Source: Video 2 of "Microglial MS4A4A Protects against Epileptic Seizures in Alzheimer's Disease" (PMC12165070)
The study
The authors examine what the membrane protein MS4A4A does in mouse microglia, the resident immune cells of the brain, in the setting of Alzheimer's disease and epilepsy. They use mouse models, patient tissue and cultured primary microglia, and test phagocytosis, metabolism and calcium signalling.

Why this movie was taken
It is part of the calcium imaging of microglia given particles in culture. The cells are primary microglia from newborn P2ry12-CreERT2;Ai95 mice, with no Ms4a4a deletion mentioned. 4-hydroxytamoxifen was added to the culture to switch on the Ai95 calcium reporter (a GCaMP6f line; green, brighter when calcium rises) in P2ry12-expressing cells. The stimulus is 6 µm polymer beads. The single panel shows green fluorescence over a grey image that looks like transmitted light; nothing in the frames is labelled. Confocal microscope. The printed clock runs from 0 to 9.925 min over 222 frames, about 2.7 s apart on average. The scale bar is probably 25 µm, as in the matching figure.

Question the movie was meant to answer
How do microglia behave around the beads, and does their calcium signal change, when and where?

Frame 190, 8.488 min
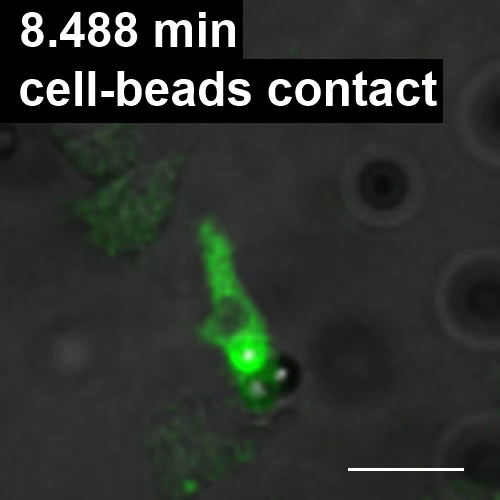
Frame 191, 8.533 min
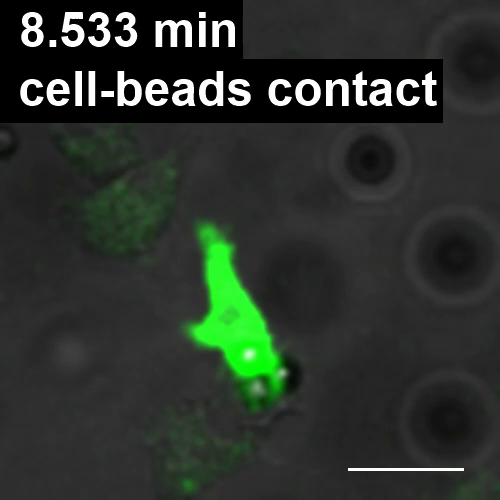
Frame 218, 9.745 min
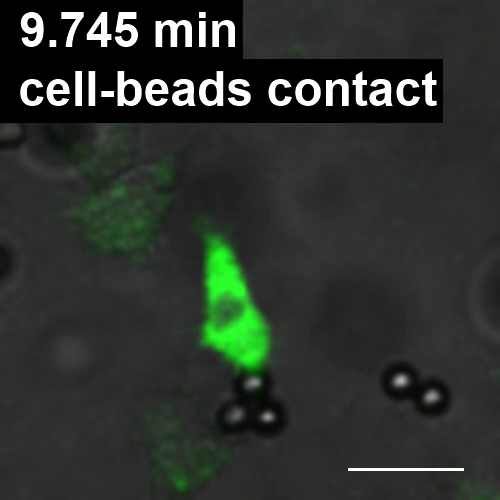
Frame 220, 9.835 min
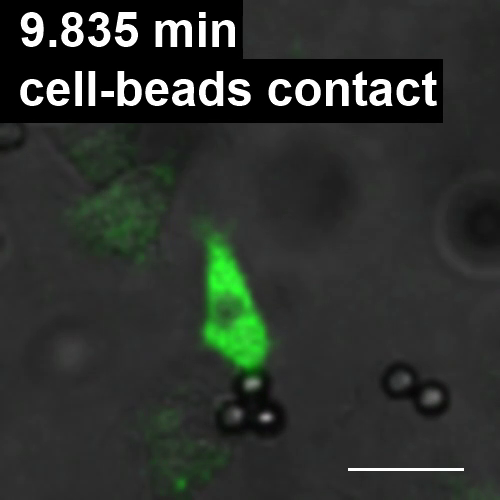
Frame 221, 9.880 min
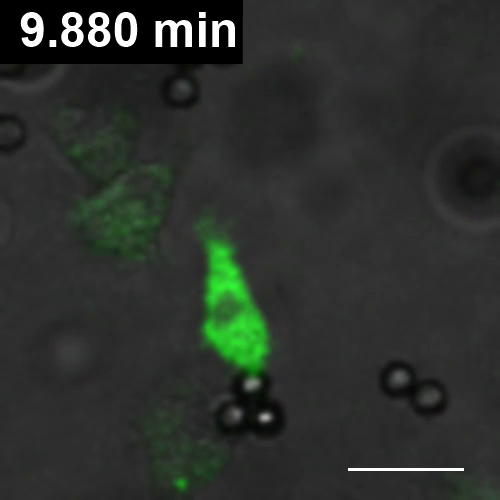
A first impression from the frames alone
The microglia loses the bead during the calcium plateau instead of completing uptake. After minutes of pulling and partial covering, the bead slides out along the body axis between about frames 203 and 215, while GCaMP6f is saturated or just starting to fall. The bead's dark outline, lost while cytoplasm lay around it, returns. Calcium is often thought to assist phagocytosis, so release after a large rise is notable. Myosin II contraction closing or squeezing an open cup is one guess; drag from the two linked beads or passive slippage are others.

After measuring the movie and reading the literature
Microglia lets a bead go during calcium surge
In the one encounter filmed, a cultured mouse microglia pulled a cluster of three beads inward for about four minutes, then had a large whole-cell calcium rise, drew back its thin covering, and within about a minute the half-covered bead slid out by one bead width instead of being swallowed.

This is one encounter, and cause cannot be tested in it. What is seen is nevertheless clear: a microglia that had pulled in a bead loses it during a calcium plateau.

The cell touches a cluster of three joined 6 µm beads at 4.2 min and draws it inward with pauses. The nearest bead comes about 26 px closer to the nucleus along the body axis, though progress had stalled by about frame 162. At frames 190-191 the reporter jumps through the whole cell; 66-80% of bright pixels are then clipped, so its height cannot be read. A thin sleeve over the two outer beads lights up, either newly extended or previously too dim to see. It is then lost: green on one outer bead falls from 84 to 6 by frame 203, on the other from 91 to 2 by frame 208. The held bead turns outward at about frame 194 and slides about 6 µm, one bead diameter, fastest between 203 and 215. A fixed dust spot stays still, so this is not drift. The bead ends at the cell tip, perhaps still touching it.

One clue from the first reader fails. The bead's dark rim never disappeared in transmitted light; green only covered it. Nothing shows that the bead was ever enclosed.

Three measurements speak against a simple 'calcium releases the bead' story. At frames 131-137 the bead slipped 10 px with no calcium rise and was regained. The cell was already shrinking before the rise, so the 14-22% loss of area afterwards is weak evidence for contraction. And a ruffle of a dim neighbour reached the outermost bead at about frames 180-192; the cluster later came to rest against that cell. The neighbour may have helped.

I still favour retraction of an open, unclosable cup (about 45%), because sleeve loss and reversal follow the rise closely. Myosin II marks such retracting cups in Dictyostelium holding two-lobed yeast, the nearest known case; macrophages can also release squeezed targets. In macrophages, calcium helps close cups around similar beads. New here is only the timing in a microglia, once.

The paper's Fig. 5A shows this cell with the bead outside in its last panel, while the caption says 'touching and engulfing'; the passages read do not discuss release. Its Fig. 4 reports about 12% of normal microglia with one bead after 2 h and about 1% with two, so failure with a cluster is unsurprising. None of the five other movies can test the event. Many encounters aligned on calcium onset, with single beads and isolated cells, would decide it.

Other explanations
1) The neighbour pulls the beads away, about 22%. FOR: a ruffle of the dim lower cell reaches the outermost bead at about 180-192; the cluster later turns by 35-40 degrees and comes to rest on that cell's margin. AGAINST: about 30 s of contact with no outward motion; the ruffle looks reduced by 195-200. Untested: no force or membrane marker. It could act together with release.
2) Stalled uptake and passive slippage that coincides with calcium, about 23%. FOR: the calcium-free slip at 131-137 and the stall from about 162. AGAINST: the later slip is larger, sustained and accompanied by sleeve loss.
3) Flow drag, about 5%. AGAINST: most tracked floating beads went left and up while the cluster went down; tracks are few and noisy.
4) Drift or display artefact, about 2%: dust spot steady, bead tracked in transmitted light.
5) Expulsion from a sealed phagosome, about 3%: sealing is nowhere shown and cannot be excluded without a membrane label.

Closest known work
Nearest: PMC3022777 (opened, passages). Dictyostelium meeting two-lobed budded yeast stalls, retracts the cup and releases the particle, with myosin II on the retracting cup. Same: joined target, stall, retraction, release. Left as new: microglia, rigid beads, and timing within a calcium plateau, in one event.
PMC8585483 (opened, passages): macrophages suddenly release squeezed soft particles ('popping', about 24% on 1.4 kPa, about 1% on 6.5 kPa), and two cells may share a target. Differs: elastic recoil of soft targets, no calcium.
PMC10313764 (opened, passages): calcium helps macrophages close cups round 6-8 µm polystyrene beads. Differs: uptake is aided, not lost.
PMC3994969 (abstract only): calcium's role in phagocytosis is controversial.
PMC10399989 (abstract only): local calcium and contractility at cups.
Eight searches in all found no report of bead loss timed to a calcium plateau in microglia.

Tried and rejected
Lost and regained dark outline as evidence of enclosure: rejected. Drift: rejected with a dust-spot test that recovers a known shift, after a first drift test failed. Dimming as the sole cause of sleeve loss: unlikely. Clear calcium-triggered shrinkage: weakened, since area fell before the rise too. Popping by recoil: unlikely with a rigid bead and a minute-long slide. Calcium rise in the neighbour: its mean green stays about 10-14. Automatic bead-to-neighbour distance: not used, the main cell's sleeve entered the mask. Other movies as controls: none suitable.

